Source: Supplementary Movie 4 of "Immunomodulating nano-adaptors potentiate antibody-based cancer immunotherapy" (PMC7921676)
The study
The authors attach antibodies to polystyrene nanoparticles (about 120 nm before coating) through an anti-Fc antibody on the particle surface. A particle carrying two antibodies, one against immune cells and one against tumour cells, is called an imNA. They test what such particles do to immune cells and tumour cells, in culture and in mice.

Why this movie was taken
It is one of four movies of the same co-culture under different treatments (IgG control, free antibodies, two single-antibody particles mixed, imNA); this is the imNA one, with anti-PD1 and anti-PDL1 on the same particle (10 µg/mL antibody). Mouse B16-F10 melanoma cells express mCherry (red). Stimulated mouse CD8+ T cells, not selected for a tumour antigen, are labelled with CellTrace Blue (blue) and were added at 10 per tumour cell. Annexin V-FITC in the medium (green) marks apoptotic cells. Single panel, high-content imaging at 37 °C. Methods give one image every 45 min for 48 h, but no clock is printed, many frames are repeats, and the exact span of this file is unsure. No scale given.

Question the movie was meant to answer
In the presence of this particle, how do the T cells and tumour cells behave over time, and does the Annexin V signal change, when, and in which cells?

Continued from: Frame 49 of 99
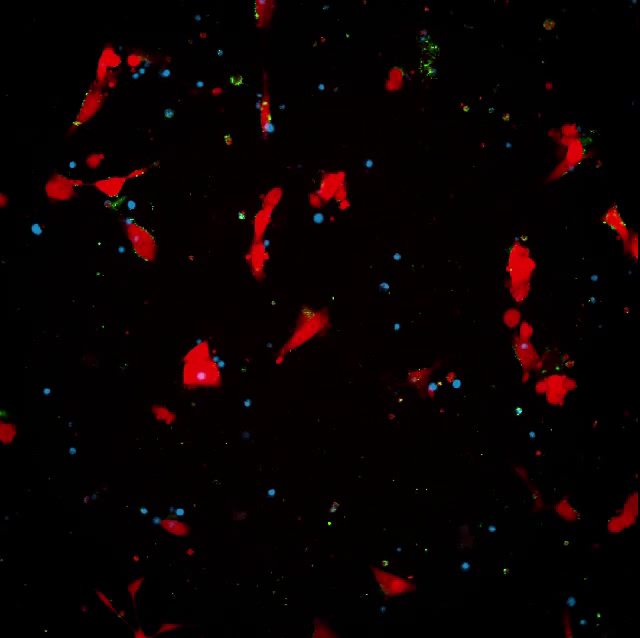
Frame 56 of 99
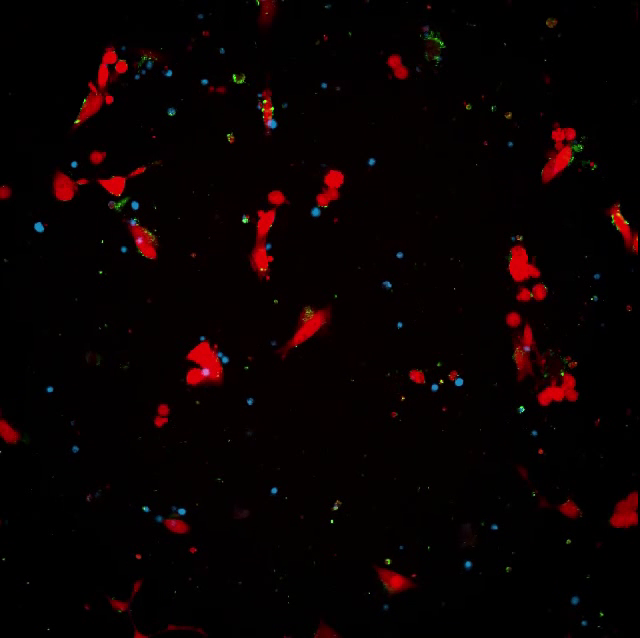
Several melanoma cells are now rounding up and breaking apart, probably by apoptosis, in which sustained actomyosin contraction can detach cells and turn blebs into rounded bodies. At the top of the right-hand chain, the large mass first throws out lobes and then leaves two detached balls. The bright central cell also throws out pieces and, together with the compact ball beside it, becomes a short string of unequal balls with the T cell alongside. The mass was made of several overlapping cells, so some balls may be whole shrunken cells and others fragments. Annexin V still barely marks most of these bodies; bright mCherry may mask a thin rim.

T-cell contact accompanies some of this damage. The narrow upper cell with a T cell at its base shortens, becomes beaded and gains Annexin V, a good candidate for contact-linked apoptosis. In the lower chain, the T-cell-bearing cell dims and splits into ragged strips, with Annexin V specks on one of them. The nearby four-lobed clump comes apart further without an evident T cell, so soluble factors or an unseen earlier contact remain possible. Culture stress alone is unlikely, because tumour cells co-cultured with IgG or free antibodies are still spread and increasing at the matching time. Several spread cells survive, some with T cells attached.

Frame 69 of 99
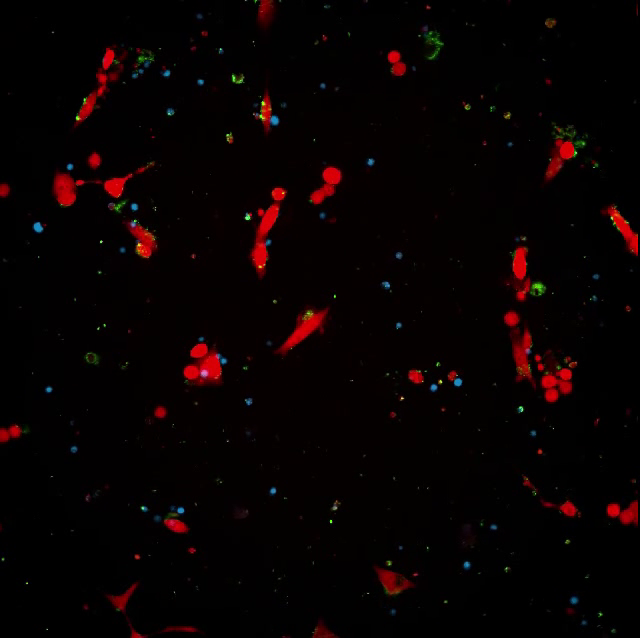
Some dying melanoma bodies now appear to lose membrane integrity. In the upper right-hand chain, a detached ball keeps its mCherry for most of the interval, then abruptly loses it and becomes strongly Annexin V-positive. This is probably secondary necrosis: rupture releases cytoplasm and lets Annexin V reach phosphatidylserine inside. No T cell is evident there. The nearby four-lobed clump has separated into four smooth balls, each about three quarters as wide as a rounded live tumour cell, so they are probably its member cells rounded and shrunken, as in apoptotic volume loss.

Contact-linked death is stronger at the upper right, where mCherry-filled balls give way to an enlarged Annexin V patch as the adjoining spindle dims. The left spindle, with T cells along it, shrinks as its far end rounds off; Annexin V outlines that end while it still holds mCherry, peaks and partly fades. This is the clearest phosphatidylserine exposure before rupture. The three-cell cluster comes apart into three bodies, matching its cell number, and keeps its T cells.

The T cell beside the central string is replaced by a smaller, dimmer body, so it detached or died. The narrow upper cell and the T-cell-bearing chain cell regain smoother outlines, but both keep Annexin V patches, so they remain damaged rather than recovered.

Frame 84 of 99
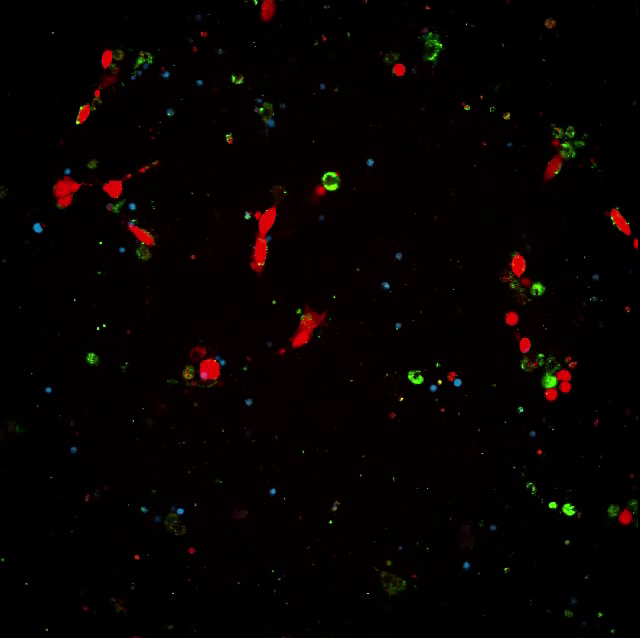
The melanoma population is now collapsing into Annexin V-positive remnants, body by body, and the area marked by Annexin V grows about fourfold. A ball in the central string loses mCherry early and keeps a bright Annexin V ring. Later, a right-hand chain ball, an isolated tumour body and the lower-right tumour cell follow. Each switches abruptly after holding bright mCherry, fitting membrane rupture at the end of apoptosis.

T cells accompany several deaths. The narrow upper cell shrinks with Annexin V patches on it, then becomes a mCherry-free, Annexin V-speckled ghost with its T cell still at the base. The lower-left cell beneath T cells also leaves a faint remnant, while the three-cell cluster loses one ball, then another dims, as its remaining cell rounds under a T cell. The T-cell-bearing chain cell collapses into a ball and Annexin V-positive remnants, and the rounded end of the left spindle empties. Yet the lower-right cell ruptures without an evident T cell, so contact is not clearly necessary. The central pair still holds mCherry beside its T cell.

In a bottom cell, Annexin V builds along one edge before the mCherry goes, so some cells expose phosphatidylserine first and rupture afterwards.

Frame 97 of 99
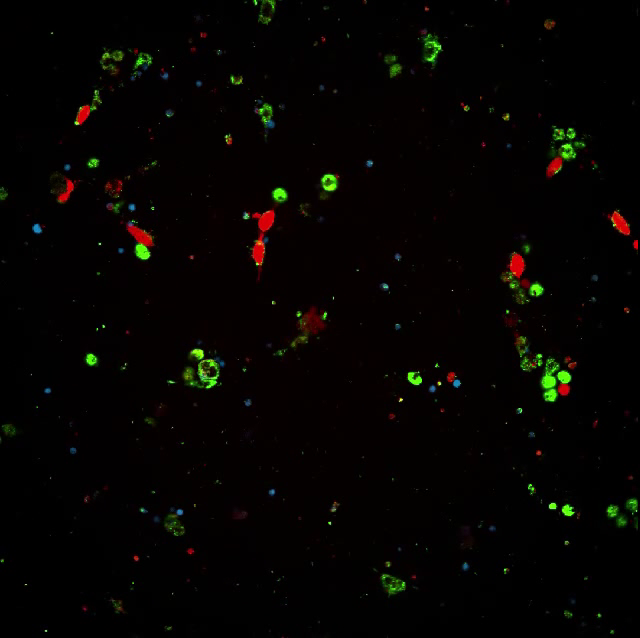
Death has now reached most of the remaining melanoma bodies, and strong Annexin V mainly reports its last step. The last round cell of the three-cell cluster, with T cells on and beside it, keeps bright mCherry for most of the interval, abruptly loses it, then gains a strong Annexin V ring. Bodies beside the left spindle and above the central pair, already mCherry-poor, also brighten, the first over several images. This refines the earlier "abrupt switch": rupture probably releases cytoplasm quickly, while Annexin V takes longer to accumulate on newly accessible phosphatidylserine.

The large angular cell below the central pair fades without an evident T cell on it, and several right-hand balls also empty. Soluble factors, earlier contact or a direct effect of the particle therefore remain possible causes. The central pair and left spindle still hold mCherry despite T-cell contact, with Annexin V specks on their surfaces. Most visible T cells stay put and retain faint CellTrace with little Annexin V, so the late loss falls mainly on tumour cells. This does not happen in the sister fields: with IgG or free antibodies the tumour cells cover three to four times their starting area by the end, and with two single-antibody particles many round up but few become Annexin V-positive. General culture failure is therefore unlikely, and the treatment probably drives the death.

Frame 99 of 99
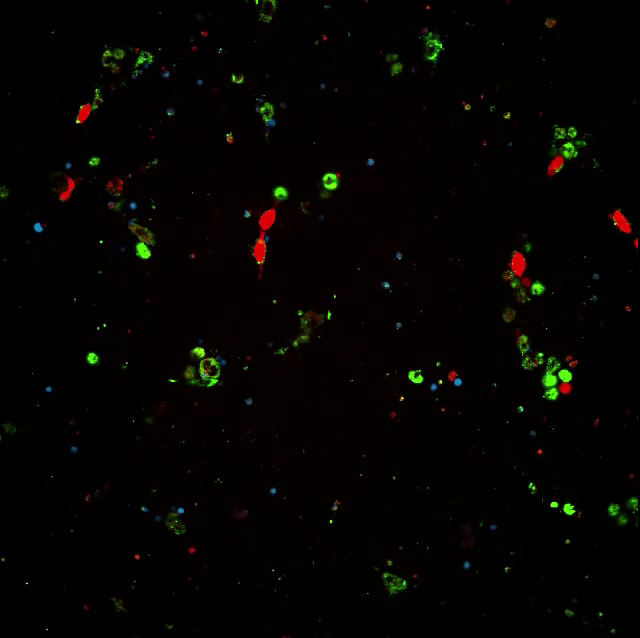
The left spindle cell has now lost its membrane barrier: within this interval its mCherry drops from bright to a faint residue, while its elongated shape stays and a T cell remains at its upper tip. Rupture, letting the cytoplasm leak out, is the simplest reading. The ghost carries only weak, patchy Annexin V, fitting the earlier view that label accumulates after the contents escape. This part of the cell was still elongated when it ruptured, but its far end, or a second cell overlapping it there, had already rounded off, shown Annexin V and emptied. Rupture therefore need not wait for complete rounding, yet visible breakup did precede it nearby. T-cell killing is plausible after such long contact, but unproven.

The angular cell below the central pair fades further and shows more Annexin V, again with no evident T cell on it. The central pair still holds mCherry beside its T cell, although the upper cell's side projection disappears, by retraction or local loss. A few other tumour cells also survive, so killing is extensive but incomplete: mCherry now covers about one seventh of its starting area. Most T cells keep faint CellTrace and stay put.

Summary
Activated CD8+ T cells can kill tumour cells through contact-delivered granules or secreted cytokines, and blocking PD-1/PD-L1 should relieve their restraint. The melanoma cells first crawled, respread and occasionally divided (frames 1–31), but mCherry area did not grow, while T cells barely crawled. T cells touching tumour cells often moved with them, and long contacts were tolerated. From about frames 36–56, many tumour cells shrank, blebbed and came apart into mCherry-filled balls with little Annexin V. Several balls came from clumps and are probably whole shrunken cells, others fragments, as expected of caspase-driven actomyosin contraction [PMC8087448]. From about frame 69, body after body lost mCherry and then gained strong Annexin V, probably because membranes ruptured and exposed internal phosphatidylserine. By frame 99 mCherry covered about one seventh of its starting area, and the Annexin V area had grown about sevenfold since frame 50. The file holds 40 distinct images, yet CellTrace fades over it as much as over the 65 images of the other movies, so it probably spans the same 48 h. On that scale, rounding and blebbing were widespread by about 24 h and rupture began around 33 h.

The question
The movie answers it for behaviour. Annexin V is confined to debris and rare bodies at first (frames 1–26), sits as specks or contact-side patches by frame 49, and rises strongly from frame 69 to 99, mainly on tumour cells and their fragments. A few small T-cell-like bodies also gained it (frames 19, 36). The other three movies help with cause, one field each. With IgG or free antibodies, tumour cells kept growing to about four times their starting area and stayed mostly Annexin V-negative. With two single-antibody particles mixed, they grew until about 28 h, then rounded and shrank back to about the starting area with little Annexin V. Death in the imNA field is therefore earlier and far more complete, and not simple culture failure. Bridging is not shown: T cells touched tumour cells no more often here (about a third) than with IgG (about half), and contacted T cells travelled with tumour cells in all four. Contact accompanied several deaths, other cells died without an evident T cell, and the contacted central pair survived. Toxicity of the particle itself needs a field without T cells.

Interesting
First, strong Annexin V usually followed mCherry loss, but not always. The rounded end of the left spindle was outlined at frame 61 and ruptured about 20 frames (some 10 h) later; the narrow upper cell and a bottom cell also carried patches first. So phosphatidylserine exposure before rupture does occur, perhaps often hidden by bright mCherry, and apoptosis followed by secondary necrosis fits best. Gasdermin E, cut by caspase-3, can drive such rupture in other cells [PMC5216131]. I am confident of the order, not the mechanism. A caspase-3 reporter, a membrane-impermeant DNA dye and gasdermin E-deficient tumour cells would test this.

Second, isolated T cells were nearly immobile, and CellTrace faded to roughly a tenth of its bright area without an obvious rise in T-cell number. Both occur equally with IgG, so neither is an effect of the particle; the low-attachment plate, bleaching and declining health are likely reasons. T cells alone, with a viability dye and ICAM-1 coating, would separate these.

Third, tumour cells with and without evident T cells collapsed over the same late period, and mixed single-antibody particles gave a delayed, weaker version. This suggests secreted interferon-γ or TNF, unseen contacts, or particle-bound antibody acting without bridging. Confidence is moderate. Transwells, cytokine neutralisation, perforin-deficient T cells and tumour cells with particle but no T cells would separate these.

